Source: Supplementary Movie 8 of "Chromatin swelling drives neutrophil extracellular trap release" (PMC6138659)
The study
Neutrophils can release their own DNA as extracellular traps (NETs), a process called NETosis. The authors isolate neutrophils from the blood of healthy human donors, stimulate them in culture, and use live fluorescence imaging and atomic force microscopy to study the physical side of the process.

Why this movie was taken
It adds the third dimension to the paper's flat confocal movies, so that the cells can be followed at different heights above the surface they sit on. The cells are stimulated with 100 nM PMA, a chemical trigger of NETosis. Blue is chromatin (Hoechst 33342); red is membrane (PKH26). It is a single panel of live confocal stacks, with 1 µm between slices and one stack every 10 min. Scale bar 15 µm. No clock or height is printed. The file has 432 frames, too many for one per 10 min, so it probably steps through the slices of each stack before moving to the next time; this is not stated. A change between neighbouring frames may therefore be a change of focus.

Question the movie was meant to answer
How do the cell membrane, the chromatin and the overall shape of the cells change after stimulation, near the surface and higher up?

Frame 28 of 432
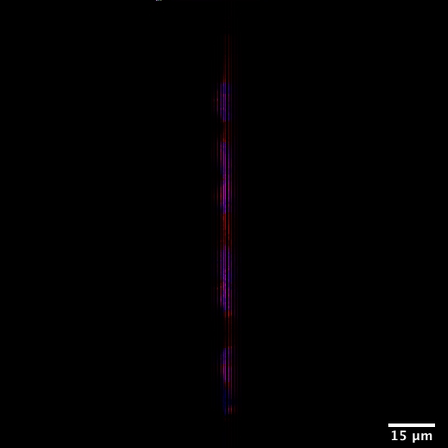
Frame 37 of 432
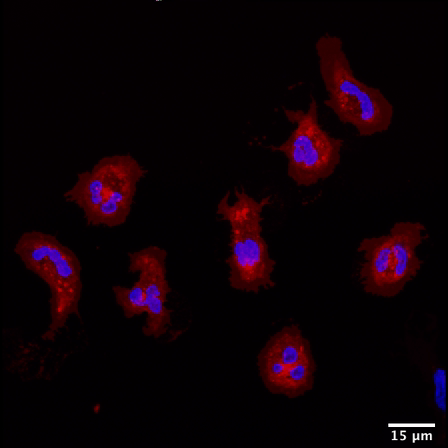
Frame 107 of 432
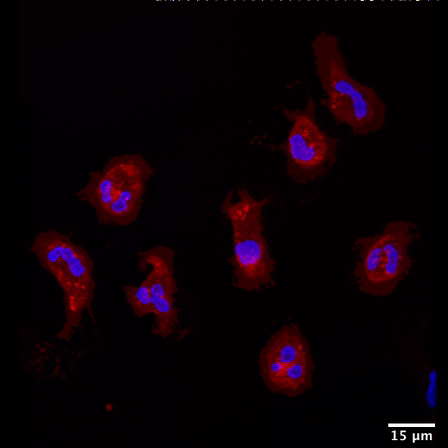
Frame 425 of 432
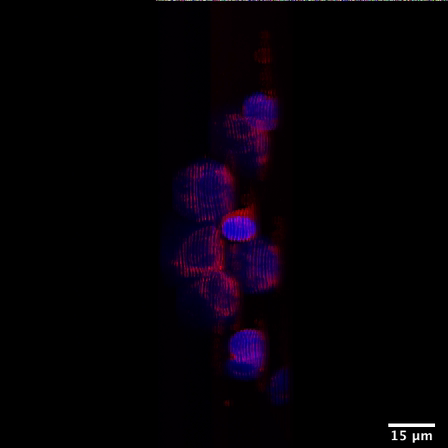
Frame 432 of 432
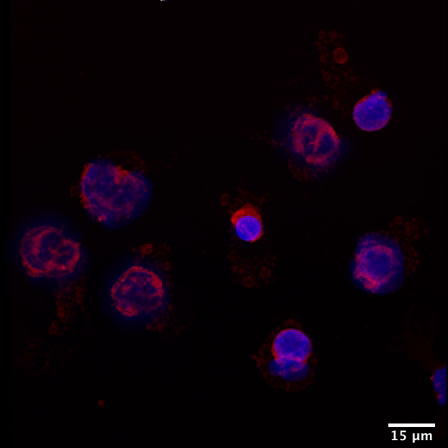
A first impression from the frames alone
Two possible nuclear routes: straight from lobes to swollen chromatin, or via a compact ball with late or absent swelling. Seen: the cell below the uppermost has a lobed, arch-shaped nucleus at about 30 min (frames 111, 124) and a swollen one at 40 min (frame 148). The curved and branched cells still have a band-like and a lobed nucleus at 40 min, and the notes put their loosening at 40 to 50 min. The uppermost and central nuclei are already small and rounded at 40 min; the uppermost loosened only at 60 to 70 min and the central one never did. The notes also give the right-hand and lowest nuclei a compact-ball stage and late onset (60 to 80 min). Inference: compaction may be a slower or competing path, perhaps an apoptosis-like condensation that must be overcome, rather than a required step. A ball stage shorter than 10 min could be missed in the early cells, and there are only eight trackable cells.

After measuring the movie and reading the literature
Some neutrophil nuclei pause as balls before swelling
In two confocal movies of PMA-treated human neutrophils, 7 of 14 nuclei were seen to swell straight from a lobed shape and 7 of 14 were first seen as a smooth ball, lasting from one 2-minute frame to more than an hour.

A neutrophil nucleus is a string of lobes, and in NETosis its chromatin swells to fill the cell. The reader proposed that some nuclei swell straight from lobes while others first become a compact ball. Seen: that is so in Movie 8. The file is a rotating projection, so matched front views were compared. Three of 8 nuclei went from lobed to swollen within one 10-min step; 5 of 8, including the upper-left cell the reader omitted, first became smooth balls. In 3 of the 5 a dim bulge then appears on one side of the bright ball. The central cell never swells.

A brief ball could be missed at 10 min. Movie 1, at 2 min, helps: 4 of 6 nuclei swell with lobes apparent, one is a ball for a single frame, one for about 38 min. A ball is real but not required, at least in those four.

What is not tested comes first for mechanism: there is no lamin or caspase signal, no unstimulated control, no light-dose control, and scoring was not blind. My preferred reading, one route with a variable pause, is about 55% likely. It rests on overlapping exit times in Movie 8 and on area falling before swelling in 14 of 14 confocal nuclei. Against it, only 14 of 37 widefield nuclei dipped by more than 10%, and one not at all. Envelope tearing as the delayed step is inference. Apoptosis-like condensation is less likely for the balls that swell, which are no brighter than lobed nuclei at the one well-matched time; it stays open for the central cell.

Frequency also cuts against a general rule: 5 of 8, 2 of 6, then 0 of 58 automated in widefield Movie 3, with three ambiguous by eye and an imperfect positive control. Ball time in Movie 3 did not predict onset, though that detector was poor. Label, light or donor may matter.

The more interesting point is narrower. In 5 of 14 confocal cells the membrane footprint falls by half or more while the nucleus is still a ball. The paper holds that swelling rounds the cell, and most of the other cells fit that order; these five do not. Bleaching of the red dye was not excluded by measurement.

The paper pictures a ball at t1 in Fig. 2d, apparently the same Movie 1 cell as my one-frame ball, and an area dip in Fig. 1b. Supp Fig. 4a shows only a direct cell. Supp Figs 1, 3 and 5 were read as captions only. Segment fusion is known from PMC10418979. Thiam 2020 could not be opened, so I call this a new case of a known kind.

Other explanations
1) Two genuinely separate routes: about 20%. The confocal counts (7 direct, 7 ball of 14) do not exclude it; overlapping exit times and the 2-min ball speak against.
2) Apoptosis-like condensation: about 15% for the ball cells that swell, about 45% for the one central cell. For: round nucleus, shrunken cell; a Movie 12 nucleus looks brighter when compact. Against: Movie 8 balls are no brighter than lobed nuclei at k4, there is no fragmentation, 4 of 5 swell later, and the Movie 1 ball dims from 106 to about 65 at near-constant area, though bleaching could do that. No caspase marker.
3) Imaging mode, label, light dose or donor makes or prolongs the pause: about 25% as a contributor. 5 of 8 in 3D confocal, 2 of 6 in 2D confocal, 0 of 58 in widefield by the automated test. Not separable here.
4) Ball universal but too brief to see: about 5%. 4 of 6 nuclei at 2 min keep lobes through swelling; one of the four (top-right) packs into a tight clover (solidity 0.93) for one frame first. 
5) Late contraction before NET release mistaken for a ball: excluded for the listed Movie 8 and Movie 1 cells, whose chromatin had not expanded; common in Movie 3.
6) View angle: excluded by matched views.

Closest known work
Nearest opened: PMC6138659 (the source). Same: ball-shaped nucleus at t1 pictured in one cell, area minimum at t1. Left as new: long pauses (about 38 min in 1 of 6; 10 min to over 60 min in 5 of 8) and cell shrinkage during them.
PMC10418979 (passages): fixed cells; segments fuse as swelling begins, while up to 23% (PMA) have enlarged but still segmented nuclei. Same variety of swollen shapes; no ball pause in the passages read.
PMC5423591 (passages): swelling is the first step seen with PMA; no ball stage in the passages read.
PMC13012954 (passages): stage classifier with spread cells and compact nuclei; no ball pause found.
PMC10486724 (abstract only): lists fusion of nuclear segments.
PMC7132277 (Thiam 2020): not available, an untested lead and the likeliest place for prior description. Six searches.

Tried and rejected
Movie 3, ball time against outcome in 37 nuclei: rho 0.08 with onset (p 0.64), -0.02 with final area (p 0.91); later onset went with smaller final area, rho -0.68 (um scale printed there is wrong, ranks unaffected). This went against the reader's prediction, but the detector mostly picked rosettes, so it is not a fair test. 
Stricter rerun on 58 tracks: nine hits, all 0.90-1.07 of baseline area, against 0.55-0.68 for the Movie 1 ball degraded to widefield sampling. Limits of that control: its shape values were printed but the exact run criterion was not applied to it; at least one ball frame (22, solidity 0.94) would fail; the one-frame ball would be missed; and about a dozen tracks ended early, so later balls in them were not tested. Three Movie 3 nuclei are ambiguous by eye: 33 (round for about 14 min, then sudden expansion, after first dimming), 34 (swells a little first) and lost track 53 (compact at about 122-134 min). 
Final area, Movie 8: direct 271, 310, 361; ball 54, 107, 147, 224, 325 um2: overlapping, 3 versus 5 cells, and ball cells had less time. True 3D volume not attempted (projections only).

